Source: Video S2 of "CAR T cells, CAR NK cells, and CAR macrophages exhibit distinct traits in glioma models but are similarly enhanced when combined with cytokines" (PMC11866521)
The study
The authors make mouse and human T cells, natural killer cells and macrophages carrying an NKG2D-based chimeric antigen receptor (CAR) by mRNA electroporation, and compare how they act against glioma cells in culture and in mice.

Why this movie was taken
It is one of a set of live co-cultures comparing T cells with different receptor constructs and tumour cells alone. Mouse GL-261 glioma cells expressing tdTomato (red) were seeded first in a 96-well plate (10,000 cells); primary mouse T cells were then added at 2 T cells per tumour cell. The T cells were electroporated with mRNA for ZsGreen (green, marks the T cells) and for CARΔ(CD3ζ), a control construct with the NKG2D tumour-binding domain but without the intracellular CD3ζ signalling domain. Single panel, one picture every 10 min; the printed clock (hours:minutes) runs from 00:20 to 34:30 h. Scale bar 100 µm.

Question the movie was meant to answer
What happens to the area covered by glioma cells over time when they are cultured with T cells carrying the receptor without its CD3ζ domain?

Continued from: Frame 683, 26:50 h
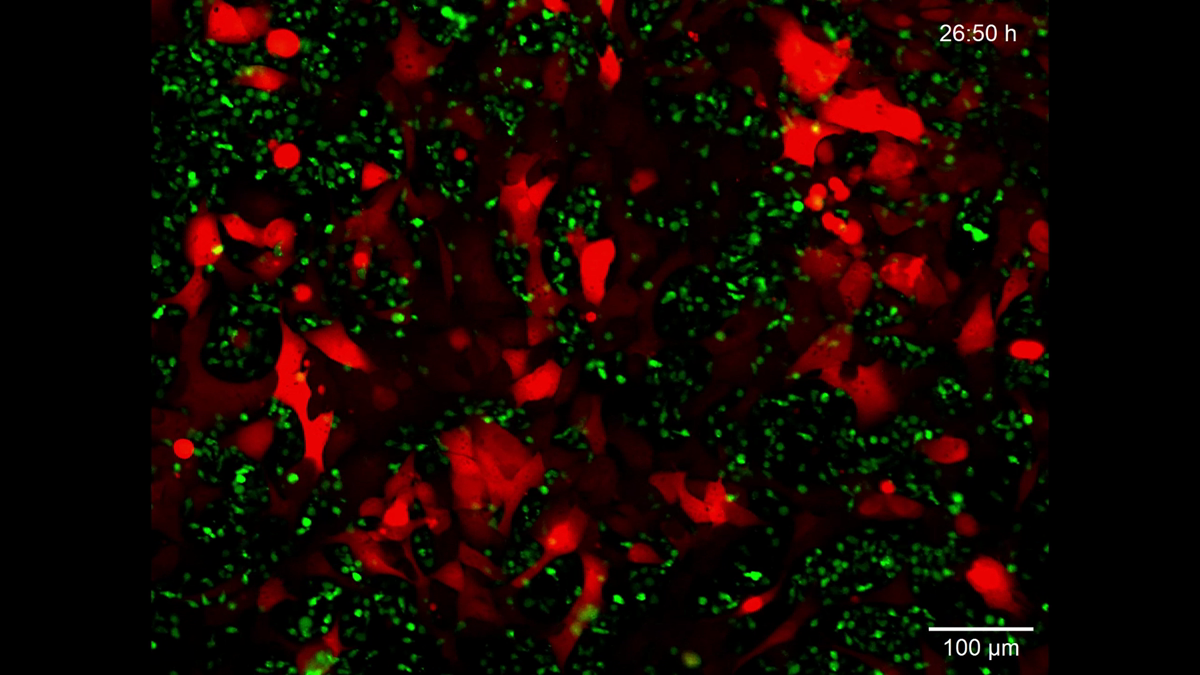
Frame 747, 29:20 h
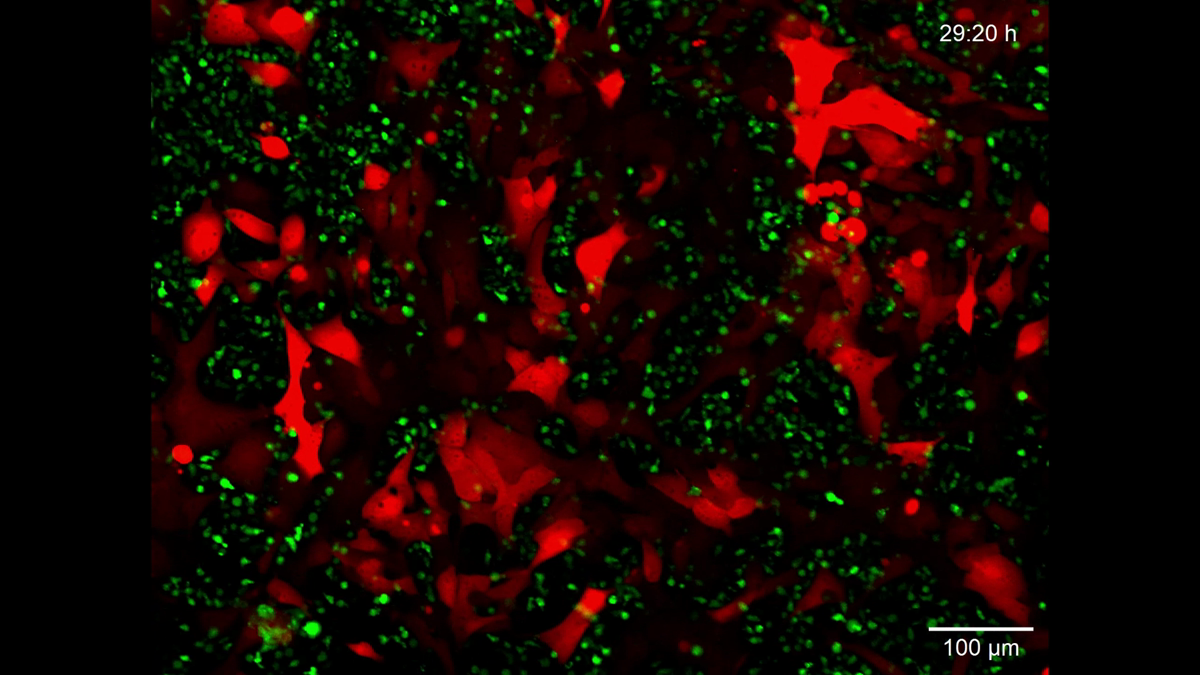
Glioma cells are still rounding and recovering, while one suspected death now looks firmer. At the right, a wedge-shaped cell contracted to a smooth sphere by about 28:00, was two-lobed at 28:50, and is now a forked spindle. The timing fits mitosis, but two daughters are not resolved. Its neighbour, my two-lobed division candidate, merged into one sphere by 27:40 and re-spread, so that reading is weaker.

The small spheres below the bright blocks have stayed beaded for over two hours without re-spreading, which supports apoptotic fragmentation. Strong ZsGreen overlap appeared there around 28:00, after the break-up, so it cannot show what started it. The blocks themselves now form a continuous, concave-edged sheet, evidence of firm adhesion.

At upper left, the pear-derived sphere became lobed by 28:50, from injury or uneven re-spreading. At lower left, a granular ZsGreen-positive mass, larger than a T cell, compacted and spread again while shifting position; it could be clustered T cells or a cell holding T-cell debris. The tumour layer has grown to about 39% of the field, so these local events barely touch it.

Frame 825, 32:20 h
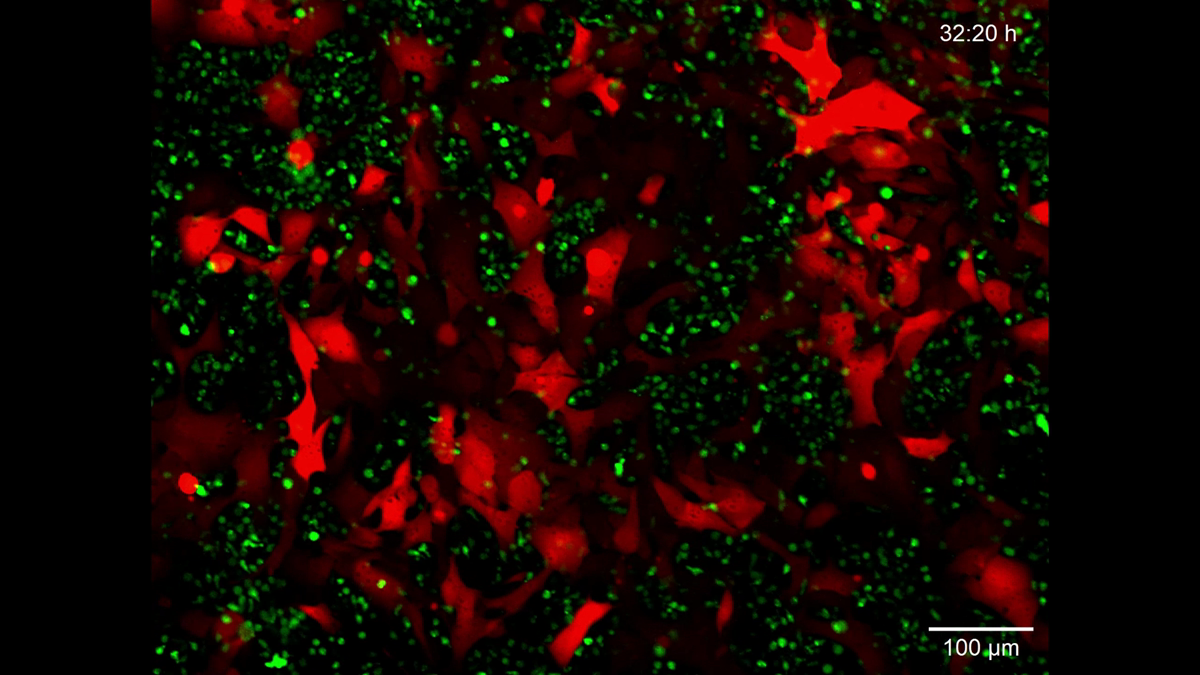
The glioma cells are closing much of their remaining ground, and the T cells persist mainly in the shrinking clearings between them. At left, the bodies enclosing a pocket of T cells flattened from ovals into angular, partly dimmer cells, even though T cells stayed beside them for three hours. T cells have favoured bare substrate from the beginning, and that preference is not strengthening; as the layer closes, a growing share of small T cells instead lies on tumour cells, still without general loss of them.

My apoptosis reading below the bright sheet is weaker: the beaded spheres lasted past 30:20, but by 32:20 several bodies there are angular or tapered, so at least some were probably rounded living cells. The sheet itself narrowed and parted into two firmly spread pieces, probably neighbours separating.

Injury remains possible locally. In the left group, a wedge-shaped cell rounded by about 30:20 and a ZsGreen-bright spot has stayed on it since; an oval at upper left rounded from about 31:00 as a diffuse ZsGreen patch gathered against it. Both remain whole, and tumour coverage has risen to about 41% of the field, as expected without CD3ζ.

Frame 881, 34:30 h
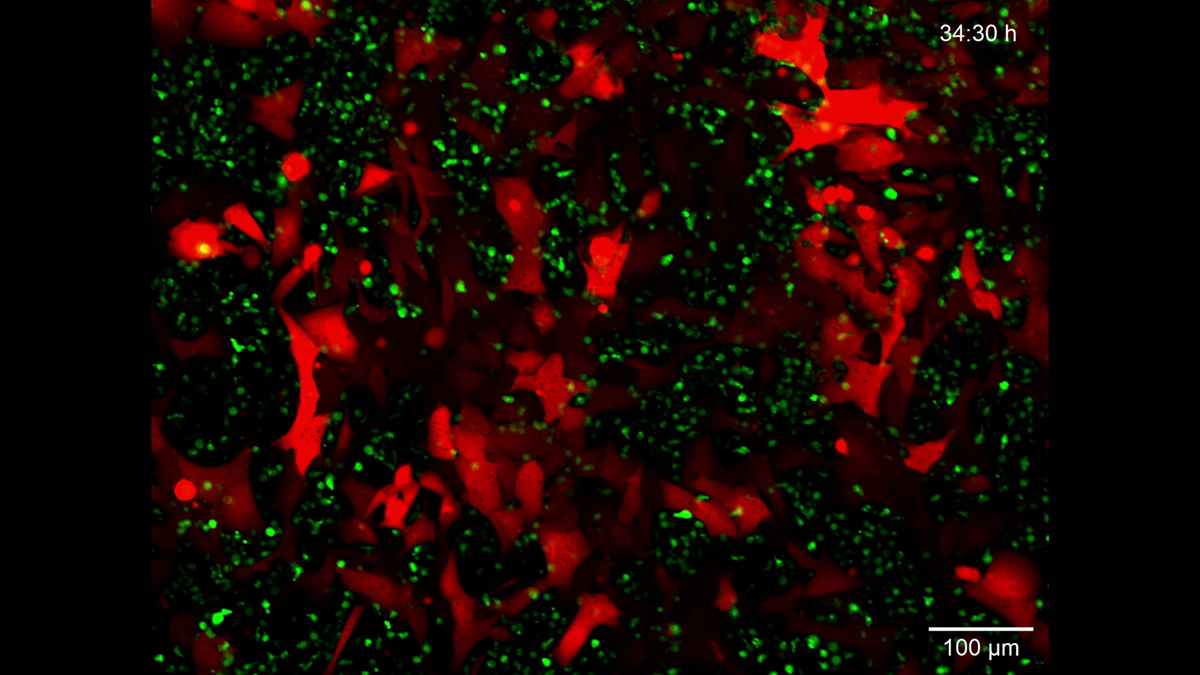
The glioma cells end the movie having expanded their layer about threefold, to some 42% of the field from 14%, despite persistent T-cell contact, as expected without CD3ζ. At upper left, ZsGreen signal lay strongly over the round tumour cell at 32:50 and again at 33:20-33:40, then largely cleared by 34:00, leaving a smooth sphere that retains tdTomato. T cells probably gripped and released it without lysis, although it has not re-spread. In the left group, a ZsGreen-bright spot has sat on one tumour cell for about four hours; that cell has merged with its neighbour's outline and the mass is still intact, so even long contact need not kill. Another round cell nearby grew a tail and joined a long, bent process, so it is regaining adhesion.

Death is likeliest in a small bright body above centre: it was lobed from 32:30 to 33:10 and had all but disappeared by 33:20, with few T cells on it, fitting apoptosis and detachment. Below the bright sheet, the doubtful bodies keep pointed, attached edges with a few round knobs, which favours survival.

ZsGreen remains visible, but it cannot show how much receptor survives. Growth here shows that binding alone does not clear the layer; proof that the missing CD3ζ is responsible needs the full receptor at matched expression.

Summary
GL-261 glioma cells adhere, spread and increase their layer while motile T cells crawl around and sometimes over them. The T cells' NKG2D domain can probably bind tumour ligands (cultured GL261 carries RAE-1 and MULT-1, PMC4425513) but, without CD3ζ, should not trigger CAR killing. T cells rose from about 230 in view at 00:20 h to 445 by 02:10 h, too fast for division, so most probably settled from suspension. They then increased to about 750 by 15:00 h and levelled off near 780, becoming smaller and dimmer, as division would predict. From about 02:30 h they formed reversible rosettes, some with no visible tumour cell. Glioma cells repeatedly rounded, beaded, re-spread and migrated. Some became two-lobed, consistent with mitosis, but separated daughters were rarely resolved. Several apparent deaths reversed; the beaded string at 23:10 h had become a flattened, angular cell by 26:50 h. A few losses remain likely, including a lobed body that disappeared near 33:20 h. From about 18-20 h, spread tumour cells bordered rounded clearings filled with T cells, and by 34:30 h they formed an extensive, patchy layer.

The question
Glioma cells were not cleared: the area they covered rose almost throughout. At one tdTomato threshold it was about 14% of the field at 00:20 h, 16% at 04:50, 24% at 15:00, 32% at 23:10 and 42% at 34:30 h, a threefold gain; stricter thresholds give two- to two-and-a-half-fold. Growth and spreading both probably contributed. The same measure in the companion movies rises about 3.3-fold with mock T cells (22 to 72%) and 2.6-fold for tumour cells alone (11 to 28%), but falls by roughly nine-tenths with full-CAR T cells (11 to about 1%). The full-CAR T cells also came to lie on tumour cells about twice as often as chance from 03:20 h on, for as long as enough tumour remained to judge, whereas these T cells, like mock T cells, stayed below chance. So the direction is answered clearly, and the contrast supports a need for CD3ζ signalling. Each condition is one field with a different starting density and fewer T cells in the full-CAR field, so slight slowing of growth cannot be excluded, and matched receptor expression still has to be shown.

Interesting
1. T cells lost about 60% of their visible footprint and half their ZsGreen brightness while their number rose and then levelled off. They became only slightly rounder. Mock T cells did the same, so the receptor is not the cause. Division with mRNA and protein dilution is the likeliest explanation for the rise; lost stimulation or dying would fit the late shrinkage. The trend is clear, its cause uncertain. A division dye, annexin V, added IL-2 and receptor staining over time would separate these.

2. T cells avoided tumour cells from the start and ended up in rounded clearings between them, visible from about 18-20 h. Mock T cells do this too, so NKG2D binding is not needed. Tumour spreading may exclude them, or T-cell clusters may hold the clearings open. I am confident of the pattern, not its direction. ICAM-1/LFA-1 blockade and tracking of clearing edges, compared with gaps in tumour-alone cultures, would test this.

3. Glioma cells often rounded or broke into beads, then re-spread without evident division. Cells in the tumour-alone movie also round, bead and re-spread, so T cells are not required. Cyclic adhesion loss, failed mitosis or imaging stress remain possible, and T cells could still add to it. A nuclear or FUCCI reporter with a caspase dye, at different light doses and with or without T cells, would distinguish them.

